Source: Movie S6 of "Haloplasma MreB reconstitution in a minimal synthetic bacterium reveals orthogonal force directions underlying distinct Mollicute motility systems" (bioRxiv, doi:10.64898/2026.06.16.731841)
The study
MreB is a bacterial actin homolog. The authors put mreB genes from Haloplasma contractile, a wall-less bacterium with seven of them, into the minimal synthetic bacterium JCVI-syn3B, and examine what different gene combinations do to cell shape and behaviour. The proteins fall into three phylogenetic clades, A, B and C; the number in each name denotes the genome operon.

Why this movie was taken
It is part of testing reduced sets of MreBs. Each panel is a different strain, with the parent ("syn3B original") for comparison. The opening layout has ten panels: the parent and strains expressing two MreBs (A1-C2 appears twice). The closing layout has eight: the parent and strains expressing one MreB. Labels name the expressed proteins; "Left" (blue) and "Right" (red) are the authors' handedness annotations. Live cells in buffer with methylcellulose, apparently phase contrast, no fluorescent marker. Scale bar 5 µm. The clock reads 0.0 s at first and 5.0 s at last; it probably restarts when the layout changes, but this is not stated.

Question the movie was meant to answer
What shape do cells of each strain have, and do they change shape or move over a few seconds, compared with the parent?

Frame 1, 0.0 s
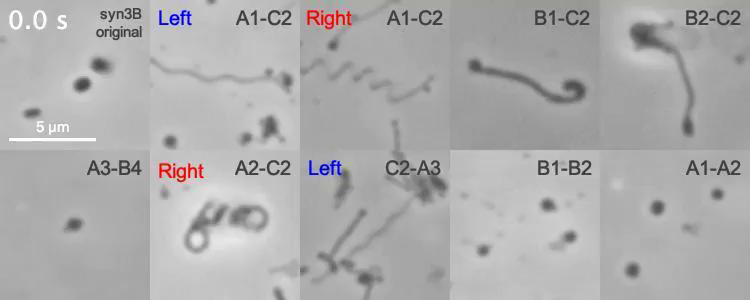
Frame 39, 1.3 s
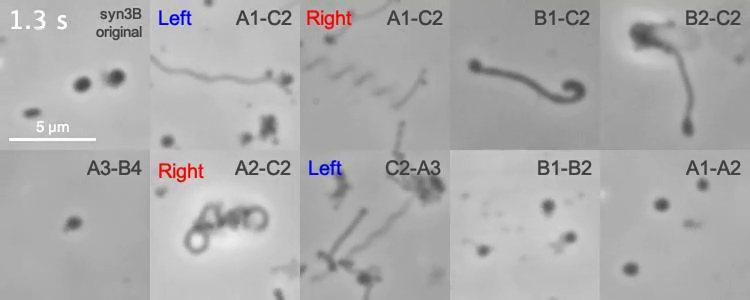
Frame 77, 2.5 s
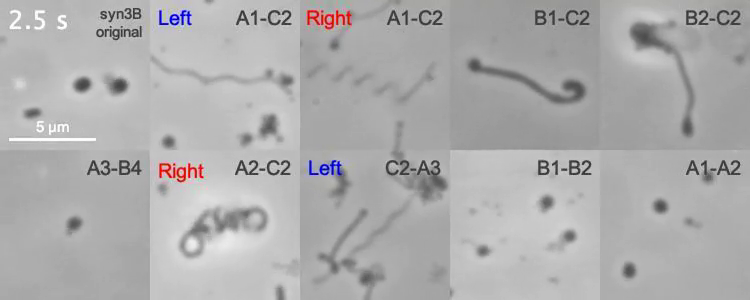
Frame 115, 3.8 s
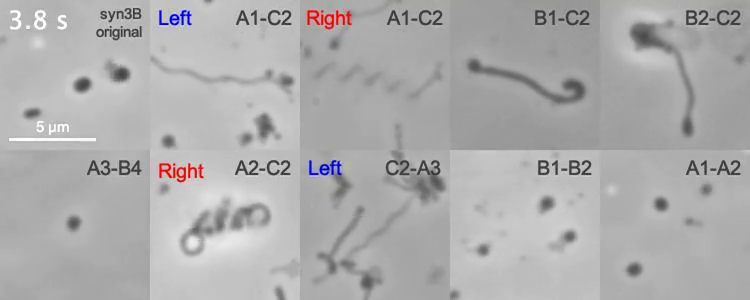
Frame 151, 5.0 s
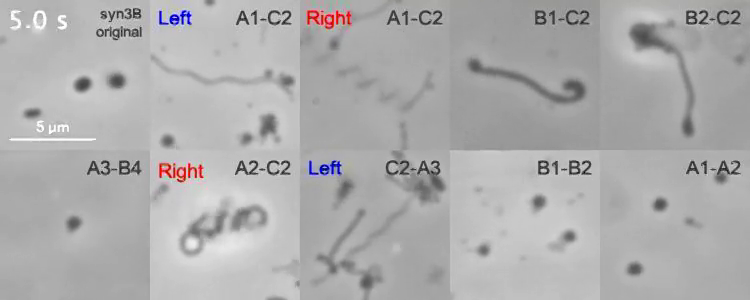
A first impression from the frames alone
The A2-C2 coil rearranges locally, opens a lasting gap and pushes one turn out of the row. Seen: the middle turns crowd, resolve, reopen a gap near 3.1 s and send one turn sideways near 3.5 s, while both end rings persist. The arrangement is still present at 5.0 s. Other elongated cells mostly hold form or shift as a whole. Inference: thermal buckling of a soft coil held at its ends is simplest. Alternatives are filament remodelling, or a moving defect where the helix reverses hand or slips in phase, as can occur in a coil whose ends cannot rotate freely. Rolling or tilt could mimic part of this, and no spring-back was seen.

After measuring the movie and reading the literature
A "non-motile" coiled cell flexes between its turns
In the one cell shown of a strain scored as non-moving, the middle turns of a coiled cell shift over five seconds, closing and reopening a gap that was there from the start; heat shaking a soft spring is the simplest explanation but was not tested.

What could not be tested comes first. There is one A2-C2 cell, one projection and five seconds. No energy-depleted or ATPase-dead A2-C2 cell is shown, and no other A2-C2 cell was found, so the cause stays open.

What is seen: the panel shows one tightly wound cell, labelled right-handed, with a ring at each end. Its middle turns do change. Grey-level variation there is about twelve times that of empty background, and in-plane registration does not restore the earlier image (correlation 0.82 after 4 s). The rings persist.

The first reader's story needs correcting. The gap is already open in the first frame. It closes at about 1.2 s, half-opens near 2 s, closes at about 2.6-3.0 s and reopens to the end: two closures and two reopenings at roughly one site. That is reversible, so "no spring-back" is wrong. The turn leaving the row is visible but amounts to 0.1-0.2 um, and turns stood out further at the start.

The favoured cause is a soft spring shaken by heat. After detrending, ring separation behaves as a bounded fluctuation (SD 0.078 um, MSD plateau), and opening is not significantly more abrupt than closing. The stiffness implied is plausible, by inference. Neither result excludes weak activity: 2 of about 3,600 A2-only cells curved transiently in the authors' hands. Against a purely local event, the gap covaries with the coil's angle (r=-0.41, p=0.016), and separation, angle, dark mass and sharpness together account for about half its variance, so tilt or bending contributes. The coil also lengthened by 0.22 um, which a stationary fluctuation does not explain by itself. Buckling between held ends is unproved.

I first suspected that one turn was being passed between two stacks, because neighbouring spaces anticorrelate. Control pairs elsewhere in the coil anticorrelate as strongly, so I withdraw this. Hand reversal cannot be read without depth. Comparison with motile cells in movie S5 failed as a positive control.

The paper scores A2-C2 as non-motile and draws it helical static; Fig. 3C prints a still with the gap open. Passive movement and flexibility of wall-less MreB-shaped cells were already described in PMC9663586. What is left is a single-cell example with turn spacing measured. The practical lesson, for this cell only, is that "static" means no classified motility, not a rigid body.

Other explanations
1) Tilt, rolling or focus of a nearly rigid coil as the main cause, about 16%. FOR: gap-angle correlation -0.41 (p=0.016), 52% joint variance, dark mass drifts about 12%, stroke lean changes. AGAINST: both rings persist; gap is unrelated to sharpness (r=0.04) and ring separation (0.00). 2) Weak active MreB shape change, about 12%. FOR: A2 is present, and 2 of about 3,600 A2-only cells curved transiently. AGAINST: strain scored non-motile; no directed propagation. Not excluded. 3) Hand reversal or phase slip, about 3%. FOR: image gradient has opposite sign in the left third. AGAINST: that third includes the outline and the run to the ring, and lean is mostly the same on both sides of the gap at 0-1 and 3-5 s; hand cannot be read without z. 4) Flow or stage drift, about 1%: registration does not remove the change.

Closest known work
Nearest opened: PMC9663586 (passages): Mycoplasma made helical by Spiroplasma MreB/fibril; its Supplementary Movie 2 shows a helical cell under Brownian motion only, and some bodies have "certain flexibility" while others are not deformed by Brownian motion. Same: wall-less, MreB-shaped cells, passive movement. Left as new: only a turn-spacing record of one tight multi-turn coil, made with Haloplasma MreBs. Others opened by passages: PMC9710875, Spiroplasma MreBs in syn3B, active helicity switching; PMC13310577, helix deformation by A22; PMC7023455, theory of thermally fluctuating helical filaments; PMC4812244, perversions in clamped fibres. Not opened: PMC11637093 (search opening only), confined helical filaments with several stable pitches.

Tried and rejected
Turn shuttling between stacks: spaces one turn apart anticorrelate (mean-subtracted r=-0.62 midline, -0.61 lower, -0.19 upper; phase-surrogate p 0.006, 0.014, 0.19; without subtraction -0.46, -0.56, -0.21; p 0.03, 0.045, 0.21). But same-spacing pairs elsewhere reach -0.69 midline, -0.66 lower and, unsubtracted, -0.79 upper, so it is not specific. Travelling bump: hinted in an upper-band kymograph, fitted apex does not move steadily. Hand reversal: ambiguous. S5 as positive control failed: motile B2-A2-C2 0.96, static C2-A3-B4 0.65-0.88, so registered correlation cannot sort active from passive. The A1-C2 right helix falls to 0.72 but is faint and drifts in focus. Duplicate frames: none found.

